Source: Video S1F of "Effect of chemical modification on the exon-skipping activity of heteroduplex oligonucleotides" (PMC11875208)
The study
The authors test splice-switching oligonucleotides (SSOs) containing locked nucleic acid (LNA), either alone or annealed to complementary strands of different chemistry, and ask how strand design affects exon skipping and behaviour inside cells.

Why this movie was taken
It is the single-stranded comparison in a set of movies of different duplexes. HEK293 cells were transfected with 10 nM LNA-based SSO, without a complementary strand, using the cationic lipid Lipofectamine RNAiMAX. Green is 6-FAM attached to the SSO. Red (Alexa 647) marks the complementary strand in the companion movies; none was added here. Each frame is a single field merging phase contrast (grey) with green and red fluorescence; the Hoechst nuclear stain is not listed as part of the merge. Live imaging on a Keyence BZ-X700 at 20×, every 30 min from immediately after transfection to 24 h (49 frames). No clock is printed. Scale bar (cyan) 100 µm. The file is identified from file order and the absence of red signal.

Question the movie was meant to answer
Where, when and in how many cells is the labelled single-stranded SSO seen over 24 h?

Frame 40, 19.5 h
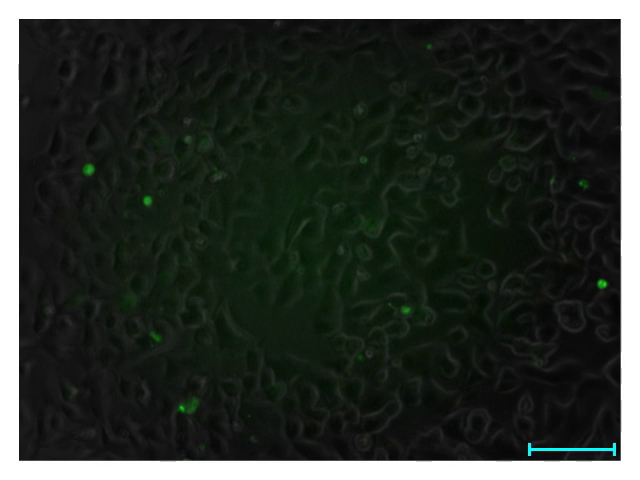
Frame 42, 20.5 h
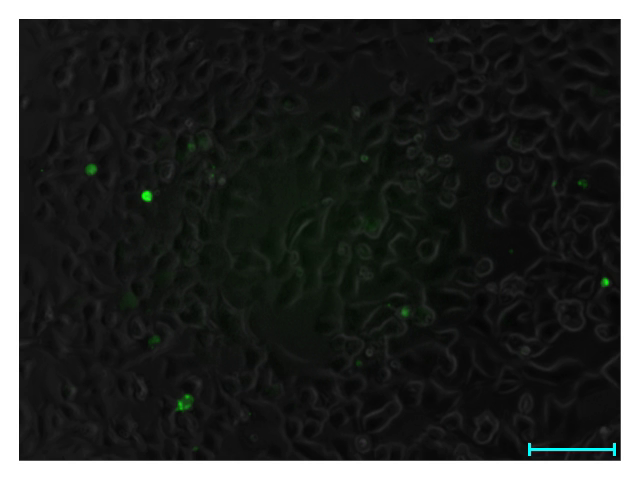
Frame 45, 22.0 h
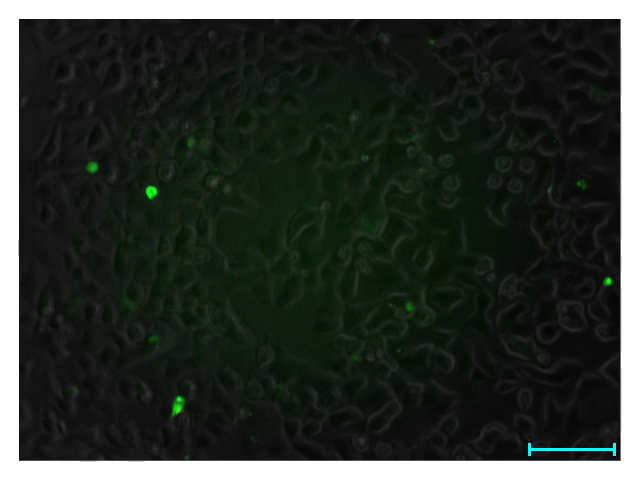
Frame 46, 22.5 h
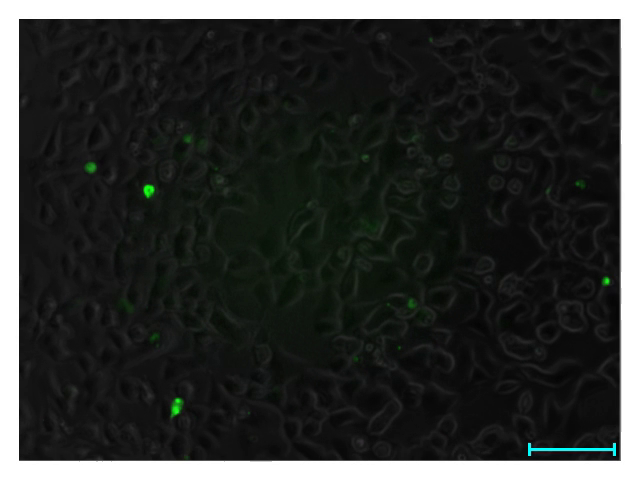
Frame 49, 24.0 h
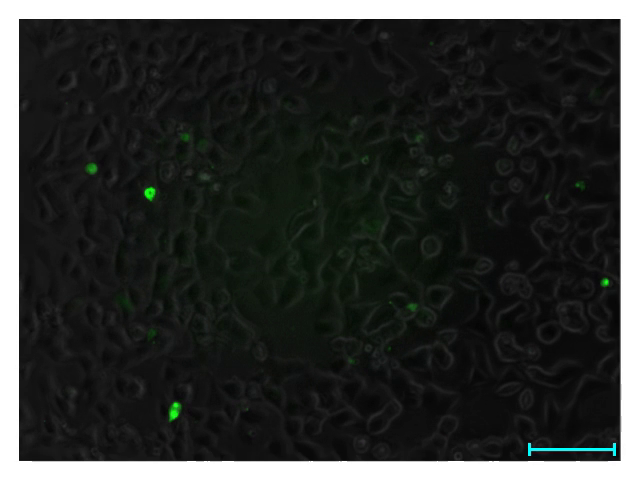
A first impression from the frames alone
A small body fills abruptly about 19 h after transfection and then plateaus around a stable dark spot. Seen: faint granular label at 18.5-19.0 h becomes compact and bright at 19.5 h, rises steeply to 21.0 h, then stays near the display ceiling with a persistent dark centre to 24.0 h. Other labelled bodies, including the smooth disc, do not jump. Known: 6-FAM dims in acidic compartments, so endosome rupture can brighten existing label, and dying cells can admit label. Inference: a threshold event such as endosome or plasma-membrane rupture fits better than steady uptake. The excluded spot could be a nucleolus, vacuole or shrunken nucleus.

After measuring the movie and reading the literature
A small rounded body fills with labelled oligonucleotide
About 19 hours after transfection, one small rounded body in a single field became bright with green-labelled oligonucleotide over roughly two hours and stayed bright, and a second body nearby did much the same, but whether these were dying cells or ordinary transfected ones was not tested.

The tests that would settle the mechanism do not exist here: no death dye, rupture marker, resolvable nuclear image, raw intensities or frames faster than 30 min. What follows is one body, plus a second similar one, among five tracked in one field.

The body does turn bright green late. Its label is absent or trace up to 18 h, climbs through successive frames from 18.5 h to a plateau at about 21 h, and holds to 24 h. The nearby smooth disc and the local background do not follow it, so exposure, haze or a splice are not responsible. The display ceiling touches 7-18% of its pixels, but the median and lower quartile are equally flat.

Three parts of the first reading need correcting. The 10-90% rise takes nearly two hours, not one jump. The dark centre is weak when the body first brightens and becomes distinct only from about 22.5 h. And the body is not alone: a lower one appears at 18.5 h and is as bright by 24 h.

What is it? A small, bright, shifting phase body is seen near this place from about 15 h. A compromised cell slowly binding oligonucleotide is my leading reading, but at less than one in two. Delivery into a living cell is close behind, and some evidence favours it: the lower body begins as granules on a diffuse patch, and in a duplex movie, mmc2, one cell carries a bright granule on a dim patch for three frames and then floods in both colours between two frames. That event was early and one-frame, so it is not a repeat of this one. Its red dye is largely insensitive to acidity, so pH alone does not explain that cell; the target has no such test. The mock movie gave no detections, which fits a signal from labelled SSO.

The paper shows this body only as one of a few green spots in the 24 h single-strand panel of Figure 3B. The passages read do not mention its late onset. The nuclear panel is too coarse to match. The images of Figures S2 and S3 were not viewed, only their captions. Nearest known work is PMC7933600, which describes sudden release and nuclear filling with RNAiMAX-delivered heteroduplexes; PMC9968291 describes discrete release events for siRNA. Only the late, slow timing in one or two bodies is left over.

The practical lesson is modest: the two brightest bodies at 24 h became bright only in the last six hours, and their viability is unknown, so endpoint counts in one sparse field would benefit from a viability stain.

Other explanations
1. Release of lipoplex cargo inside a living cell, with nuclear filling (about 38%). For: in mmc2 a bright two-colour granule sits on a dim labelled nucleus-like patch at frames 8-10 and the cell floods at frame 11, mean green 20 to 118 and red 31 to 208; the lower body here shows granules first; a central dip could be a nucleolus. Against: the target takes 4-5 frames, no docked granule is seen on it beforehand, and published single releases disperse within seconds to minutes, so several releases would be needed.
2. A loaded fragment landing on or drifting into the body (about 11%). For: 30-min frames. Against: steady growth in place over five frames, and no equally bright nearby object vanishes.
3. 6-FAM brightening by pH relief of label already present (about 5%). Against: almost no label before frame 38; this does not exclude strongly quenched label. In the mmc2 cell Alexa 647 (largely pH-insensitive by established knowledge) rises with green, so pH alone does not explain that one cell; it says nothing direct about the target.
4. Focus, exposure, splicing or clipping (about 1%): disc and background do not step with it.

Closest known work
Nearest: PMC7933600 (opened, passages): LNA/DNA antisense strand alone or as RNA heteroduplex, RNAiMAX, live imaging every 30 s for 2 h. Same: sudden vesicle release and rapid nuclear filling with the duplex. Differs: early, Huh-7 cells, and only 2% of single-strand cells show uniform nuclear label. Left as new: only the late (about 19 h), slow filling of one body with single-stranded SSO, whose mechanism is untested.
PMC9968291 (opened, passages): lipid-delivered siRNA; sudden rises in single-cell signal, validated with galectin-9. Differs: siRNA, cytosol, dispersal over about 20 s; apoptotic cells masked.
PMC7156650 (not opened, abstract only): galectin-9 and escape of cholesterol-siRNA.
Two searches for dying cells filling with labelled oligonucleotide found no matching paper; that dead cells can take up oligonucleotides is established knowledge, not a source opened here.

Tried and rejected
Exposure or haze change: rejected by local background and the disc. Plateau as pure clipping: rejected, since most body pixels are unclipped and flat. Uniqueness: rejected by the lower body. Matching to a Hoechst nucleus in Figure 3B: failed for lack of resolution. Automated counts in duplex movies (9, 25, 18, 9) are candidates only: tracks hop and merge (two of the nine plotted in a check share most values with another), and in the main movie scale-bar remnants were tracked, so rates were not compared.

